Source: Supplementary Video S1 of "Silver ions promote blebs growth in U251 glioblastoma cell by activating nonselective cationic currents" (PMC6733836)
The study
The authors apply silver ions (Ag+), a sulfhydryl reagent, to cultured human U251 glioblastoma cells and examine intracellular calcium, membrane currents and cell morphology.

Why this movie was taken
It is part of the basic description of cell morphology during silver treatment. It is a single-panel, greyscale, transmitted-light (bright-field) time-lapse of one field of U251 cells, with no fluorescent marker or colour code. According to the methods, cells were washed with PBS, treated with 3 µM AgNO3 in Ringer's solution at room temperature (18–22 °C), and photographed at 20× every 30 s for at least 30 min. The file's own caption gives no details, so the 3 µM dose and the 30 s interval for this particular movie are inferred from the methods and figure legend. The printed clock runs from 0 to 40 min; in the matching figure, time is counted from silver application. Scale bar 50 µm.

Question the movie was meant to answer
Does the shape or surface of the cells change during silver exposure, and if so how, when, and in how many of the cells?

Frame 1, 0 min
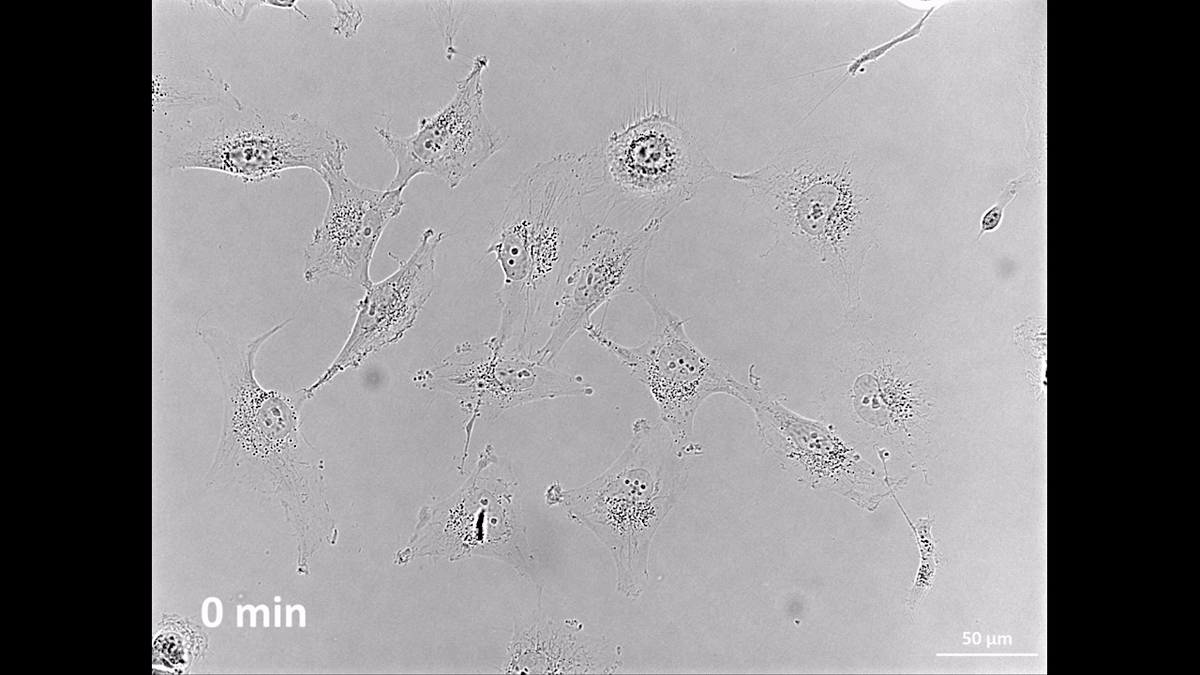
These U251 glioblastoma cells are attached, flat and apparently intact at the start of silver exposure. In adherent cells generally, an actomyosin cortex tethered to the plasma membrane resists cytoplasmic pressure, while stress fibres and integrin adhesions hold the cell spread; pumps and channels keep volume steady and cytosolic calcium low. Ag+ binds protein thiols, so it could disturb channels, calcium handling or the cortex itself, and the cell surface is where failure of that balance would show.

Most of the roughly twenty cells in view, some cut by the field edge, extend thin lamellae and long processes, several touching neighbours. Fine straight striations in the lamellae of the central cells are probably stress fibres under tension. Nuclei are smooth-edged with distinct nucleoli, and refractile granules crowd around them, probably lysosomes, lipid droplets and other organelles that bright-field cannot tell apart. One cell in the upper centre is more compact and thicker, with fine spikes along one edge that could be retraction fibres or filopodia, so the population is not uniform.

Small knobs already sit on some process tips, perhaps from normal retraction or the PBS wash. No large, clear blebs bulge from the cell bodies, so this serves as the baseline.

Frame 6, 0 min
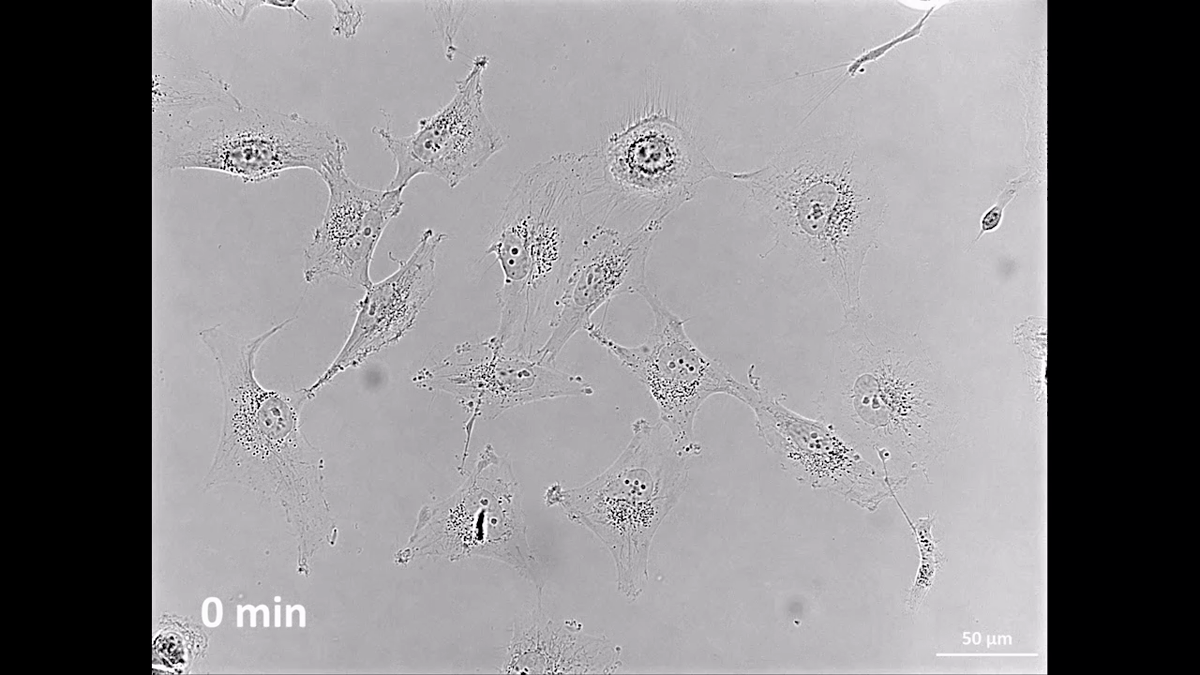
The cells hold their shape over this first interval of about half a minute. Lamellae, long processes and cell-to-cell contacts stay where they were, nuclei remain smooth-edged, and no new bleb rises from any cell body. If silver is already binding thiols on channels or other surface proteins, that has not yet visibly loosened adhesions, weakened the cortex or swollen the cells.

In the very flat cell on the right, threadlike organelles, probably mitochondria, fan out from beside the nucleus among the dark granules. They look crisper now, but a small focus shift could account for that, so it is not evidence of a silver response. The knobs on process tips also persist with little change, which supports treating them as part of the starting state.

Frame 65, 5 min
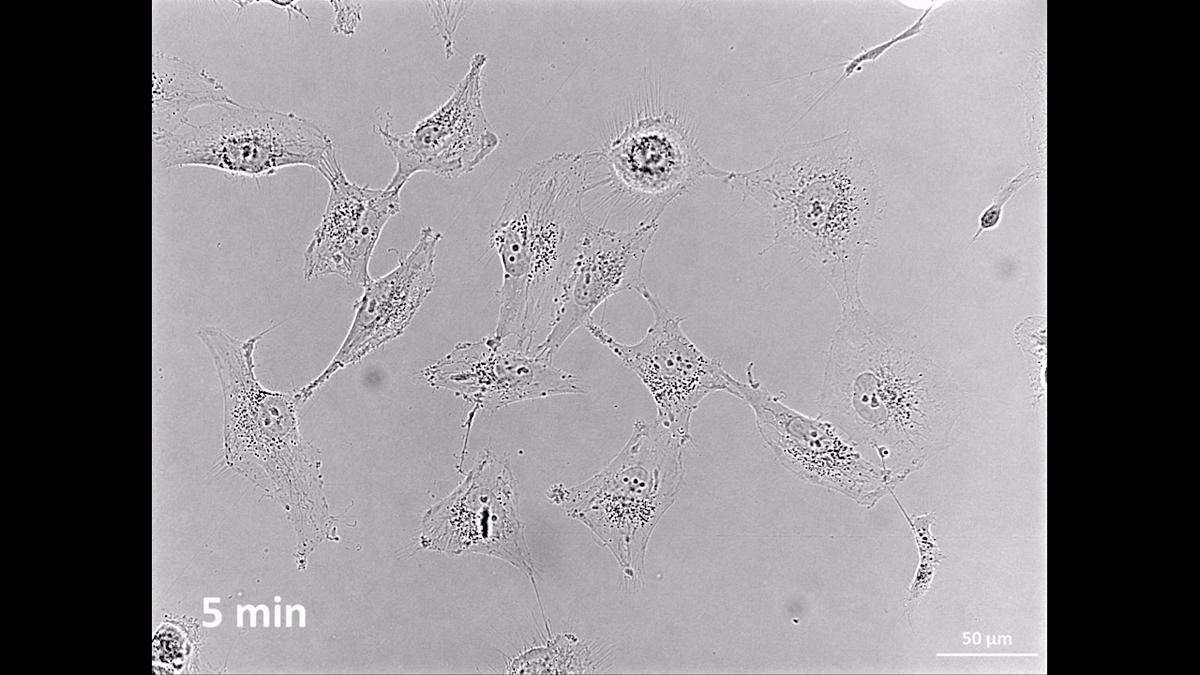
Several cells are now pulling in their margins while their bodies stay anchored. The lower-left cell draws in its side lamella and shortens its upper process, and the lower-central cell withdraws a corner. Both leave thin strands outside the new edge, probably retraction fibres held by remaining adhesions. The upper-left cell draws its contact with the chain out into parallel strands, the small spindle-shaped cell between the central cells trims its tips to fine threads, and the compact cell has more spikes around it. The clearest retractions come after about 3 min.

This fits cortical tension beginning to exceed adhesion. Silver could raise calcium and myosin contractility, or weaken adhesions directly, but the wash, cooling to room temperature and ordinary motility could also contribute. Nuclei stay smooth and no large blebs rise from cell bodies, so gross cortical failure is not visible.

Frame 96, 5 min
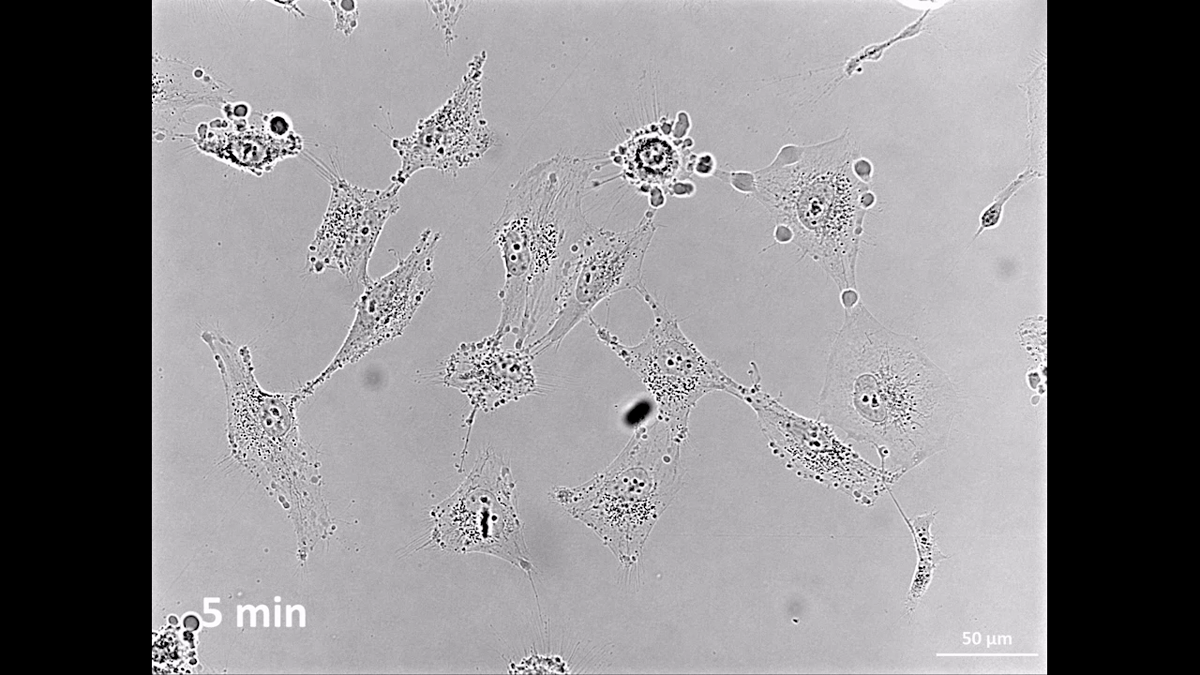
The cells have begun to bleb: membrane is bulging outward where the actin cortex probably breaks or loses its grip, letting cytoplasmic pressure push it out. Onset is abrupt, at about 7.5 min. Within one half-minute step the upper-left cell pulls in its broad lamella and sprouts blebs, while the compact cell loses its skirt and becomes ringed by them. This pairing of retraction and blebbing fits a surge in myosin contraction. It could be calcium-driven, since silver nanoparticles raise calcium in U251 cells and their blebbing needs external calcium [PMC13186830], but calcium is not measured here.

The flat cell right of the compact one follows about half a minute later and stays spread, yet smooth, clear blebs swell steadily from its corners and process tips. Ordinary blebs retract over one to two minutes [PMC4632591]; after about a minute and a half these are still growing, suggesting slow cortical repair, added water entry, or both.

The spindle-shaped cell below the central pair pulls in both ends, leaving long retraction fibres but raising only small beads, so contraction need not bring large blebs at once. Most other cells also carry only marginal beads, and the very flat cell on the right has no obvious blebs, so sensitivity varies. Nuclei remain outlined, with no clear sign of lysis. Silver is the likely trigger, but there is no untreated control here.

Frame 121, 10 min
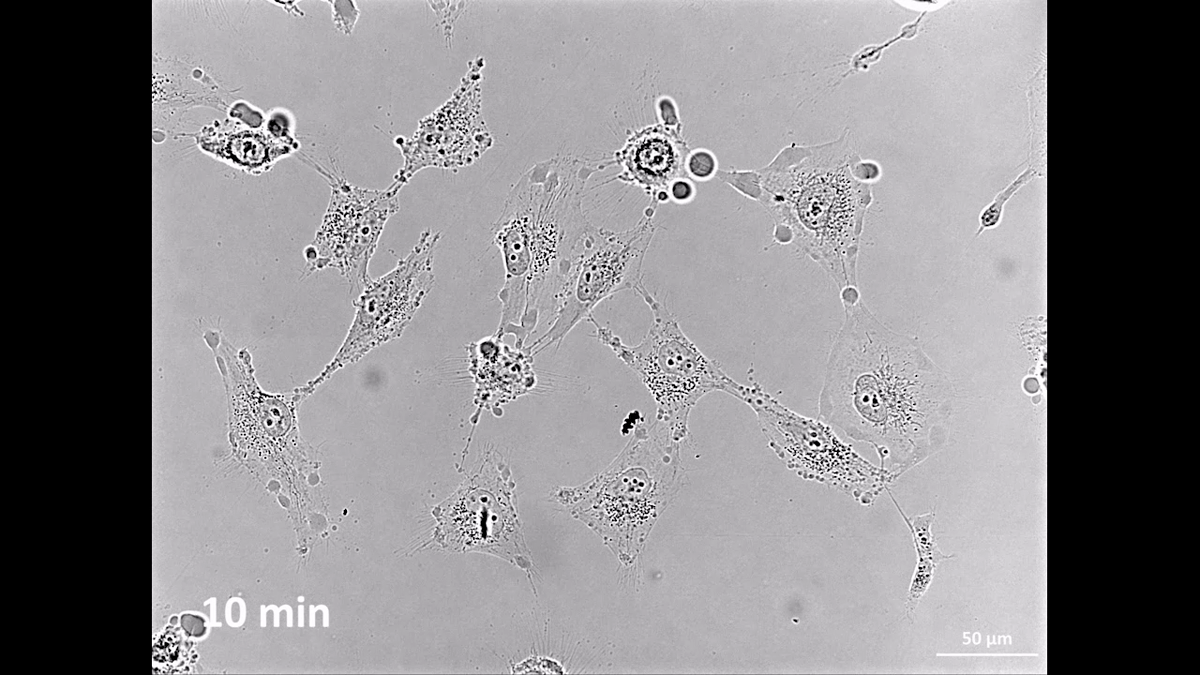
Blebbing is now spreading through the population while the first blebs mature. On the compact cell, many small protrusions give way to a few smooth, rounder ones. Several abutting blebs on the side facing the flat cell join by about 10.5 min into one sphere, which keeps swelling and retains a faint branched seam. Cytoplasmic pressure probably peels the membrane between neighbours off its remaining cortex, and larger blebs need less pressure to expand. The blebs look dark while they join and clear as the sphere rounds, which could be a focus effect rather than material leaving them.

The small cell below the central pair, already retracted, contracts further and raises a large bleb at about 11 min. Here the bleb trails the first retraction by roughly three to four minutes, so the two are not locked together. The central pair and the lower-left cell gain clear, low blebs while staying spread, and even the very flat cell shows pale ones along its outer margin. Whole-cell rounding is therefore not required.

In the flat cell beside the compact one, some corner blebs flatten or disappear, suggesting partial cortical repair. Nuclei stay outlined, with no evident lysis.

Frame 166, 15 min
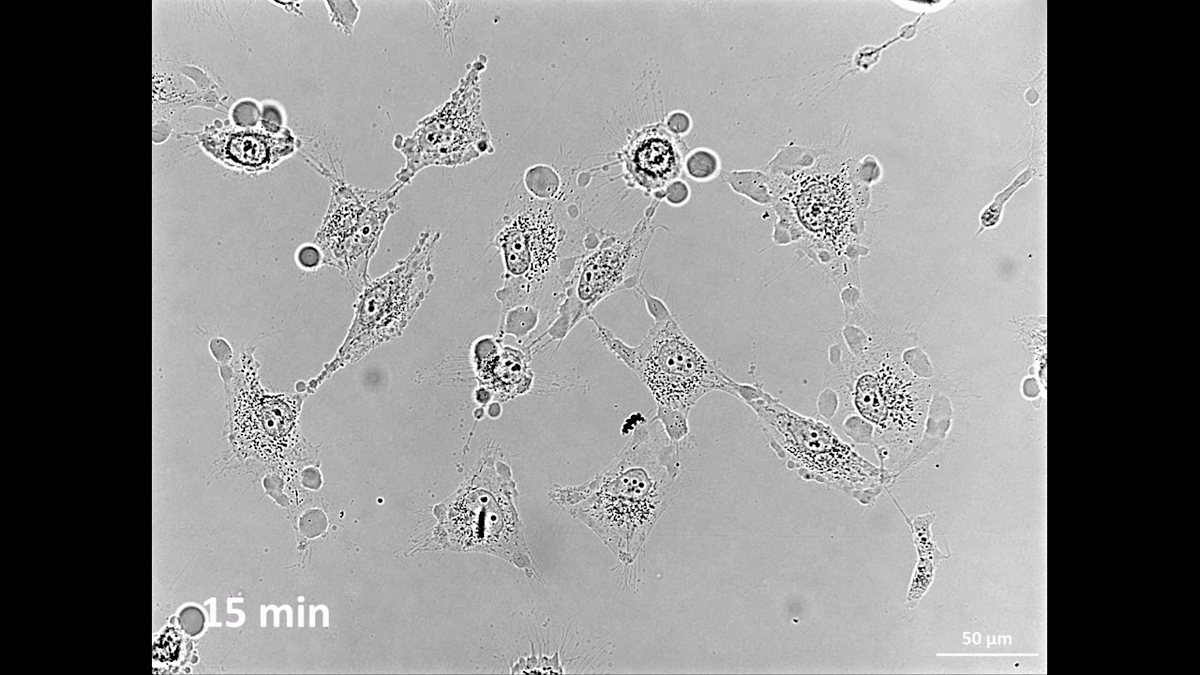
The flat, well-spread cells are now losing their lamellae, while clear blebs swell at what remains of their edges. The very flat cell on the right changes most: its outer blebs enlarge first, then late in the interval its broad sheet gives way and large pale blebs surround a granular centre. The flat cell beside the compact one and the left cell of the central pair follow a similar course. The very flat cell was therefore delayed rather than resistant, as its earlier lack of blebs might have suggested.

At the left corner of the upper-left chain's middle cell, a small knob buds a second lobe at about 12.5 to 13.5 min. The two then round into one sphere about 8 µm across by 14.5 min, and it swells to about 10 µm by 16.5 min without collapsing. Two low lobes at the top of the central pair's left cell also become one dome. The compact cell's elongated bleb rounds up instead. All suggest membrane under pressure with little cortex to shape or retract it; water entry could add to the volume.

The very flat cell's threadlike organelles now look shorter and more clustered, perhaps from mitochondrial fragmentation or simple retraction. Most nuclei remain outlined, and lysis is not evident.

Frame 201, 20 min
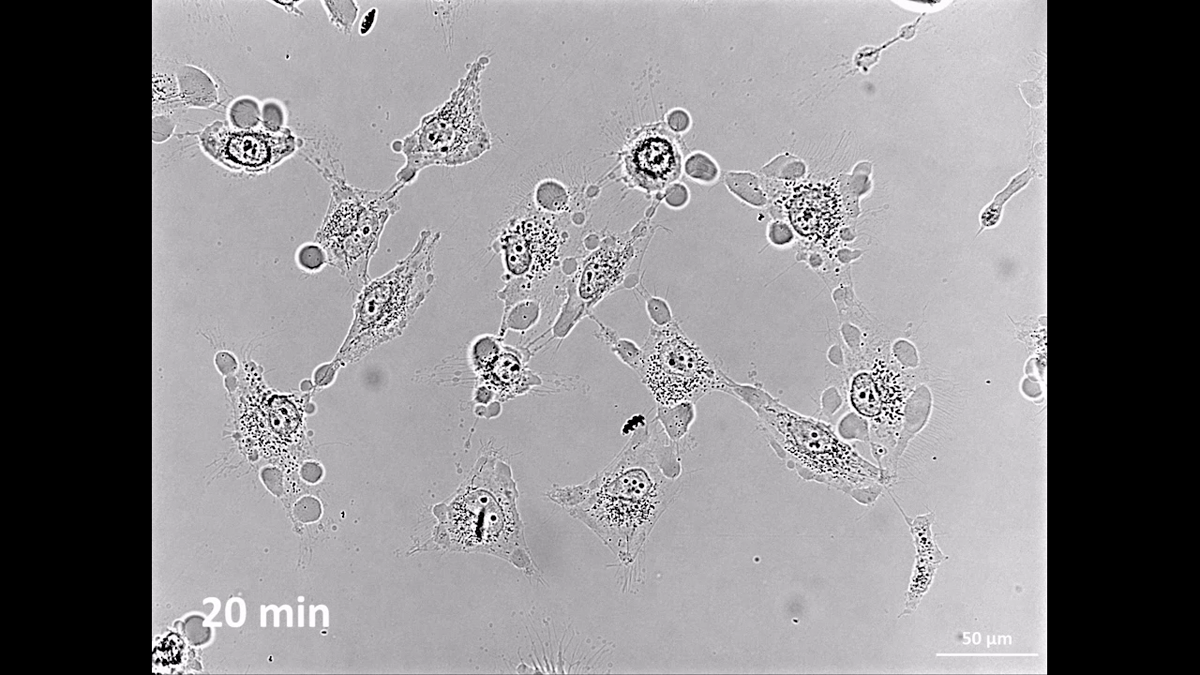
The population has moved from starting blebs to reshaping and enlarging them, as slow contraction of the cell bodies continues. The flat cell beside the compact one shows this best: its sheet draws in toward the granular centre, and its lower-left lobe steadily thickens into a refractile sphere. Similar flat lobes on the very flat cell, the lower-left cell and the central cell's processes become rounder and more sharply bounded, and two neighbouring lobes on the very flat cell's outer margin become one. Pressurised membrane with little cortex and loosened adhesion would tend to round up this way. Cytoplasm squeezed from the contracting body and water entry could both supply volume.

The middle chain cell's sphere widens from about 10 to 12 µm, which if it is round means over half as much volume again, and the third chain cell's lower process swells into an oval bleb. Growth is not uniform: the compact cell's largest bleb becomes lopsided without collapsing, and the upper chain cell loses marginal knobs, so some pressure relief or cortical repair probably persists. The two lower-central cells stay largely spread.

Granules look more crowded in the contracting cells, but nuclei remain outlined and no cell clearly bursts.

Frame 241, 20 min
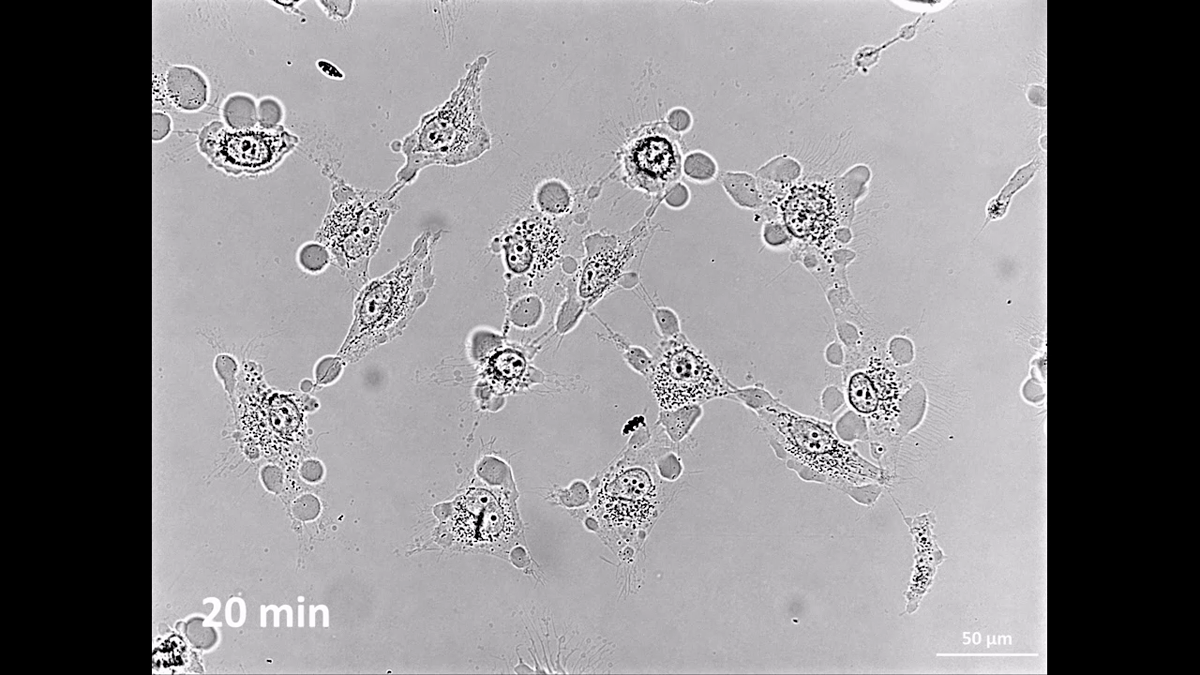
Two more well-spread cells are now giving way, so the response is spreading with cell-specific delays. Both lower-central cells, largely spread until now, convert their corners into clear, rounded blebs. The right one goes first, drawing in its side process and raising blebs at two corners. The left one follows within about a minute, swelling a large bleb at its upper end and a smaller one at its lower corner. Blebs arising where lamellae retract suggest that weakened cortex and adhesions at the margins yield first to cytoplasmic pressure, possibly helped by water entry. The upper chain cell remains largely spread.

In cells already affected, the central cell's body contracts further, the lower lobe of the central pair's left cell rounds up, and new lobes appear along the chain's third cell. The middle chain cell's sphere keeps widening, from about 12 to 13 µm. The flat cell beside the compact one differs: its refractile sphere becomes flatter and paler, suggesting partial pressure relief or cortical recovery, although a height change could contribute. Nuclei remain outlined and no cell visibly bursts, so most cells are losing their spread shape without evident lysis.

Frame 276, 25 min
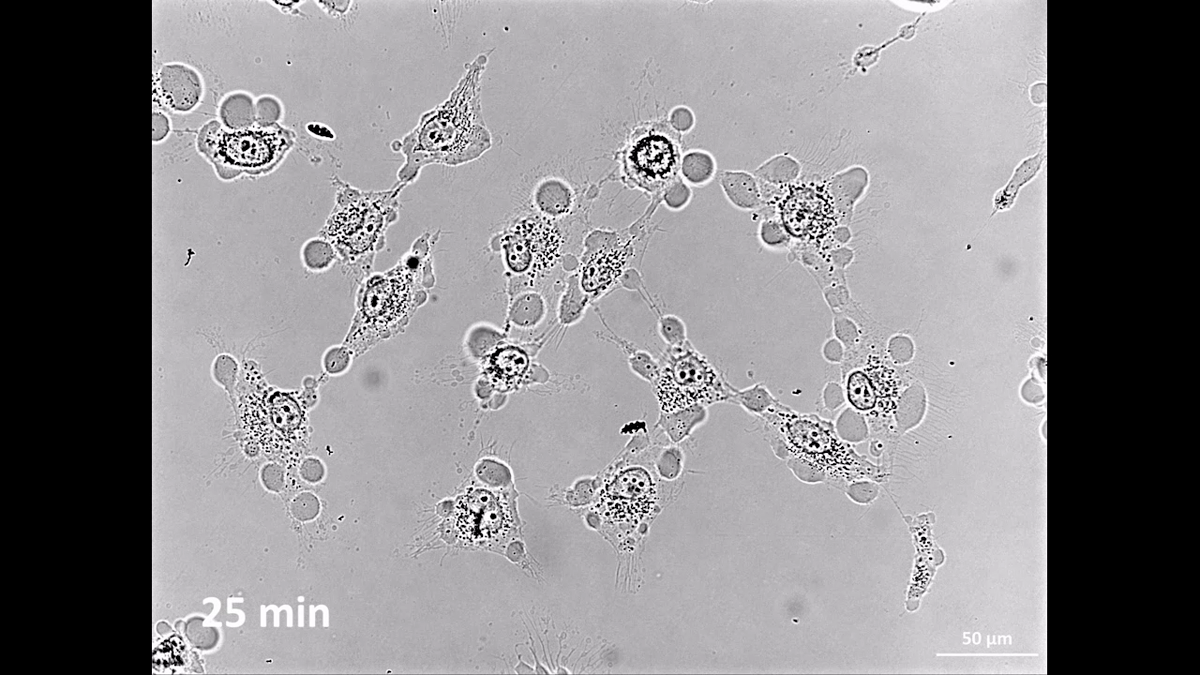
The cells are now consolidating their blebs, and contraction continues more slowly. Along the lower edge of the upper-left cell, fine scallops give way to a few broad, rounded lobes, while its two upper blebs persist. This fits pressurised membrane peeling further off the cortex, with small bulges merging or draining into larger ones. The elongated cell joining the central cell to the very flat cell follows: its low lower margin becomes distinct rounded blebs.

The chain's middle cell draws in further and its process toward the upper-left cell thins to remnants, so adhesions and tethers are still yielding. Its sphere broadens slightly and looks less refractile, perhaps as pressure eases or it settles. The third cell contracts too; the dark spot at its upper end lay over the upper chain cell half a minute earlier, so it is a drifting particle and not part of the response.

The upper chain cell stays largely spread. Most large blebs neither retract nor burst, suggesting limited cortical repair without evident lysis.

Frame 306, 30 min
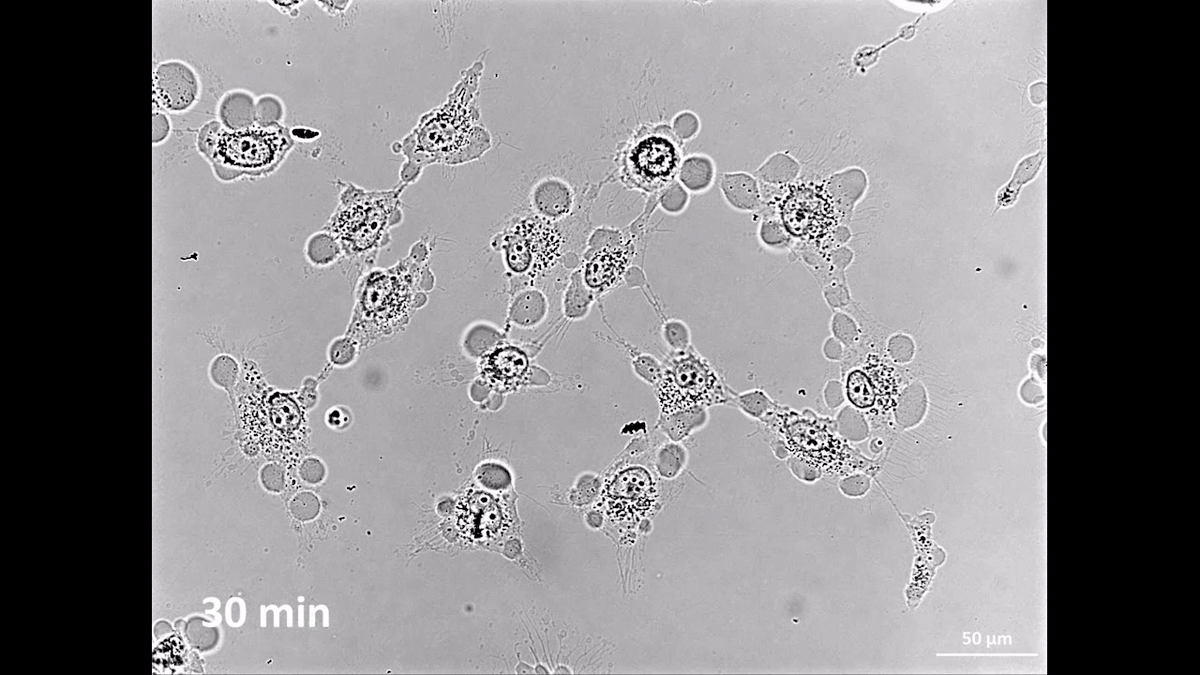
The cells are settling near a plateau: most large blebs persist with almost the same outline, while slow contraction of the bodies continues. A normal bleb would have retracted many times over, so the cortex is probably still not rebuilding effectively beneath these. Yet they no longer swell much, the middle chain cell's sphere holding near 14 µm, suggesting that membrane tension, falling cytoplasmic pressure or slower water entry now limits them.

The upper chain cell, the main spread holdout, narrows along its upper lamella and gains an indented edge, so it too is delayed rather than resistant. The middle and third chain cells draw their end spheres slightly toward their bodies, consistent with residual tension. In the elongated cell, the lower marginal blebs narrow at the base and become more domed and refractile, so they are probably rounding up off the substrate rather than draining.

The dark spot on the third cell slides over it and away as a round, granule-containing body; it could be a detached cell fragment, but its origin is not visible. Nuclei remain outlined, and no attached cell visibly bursts.

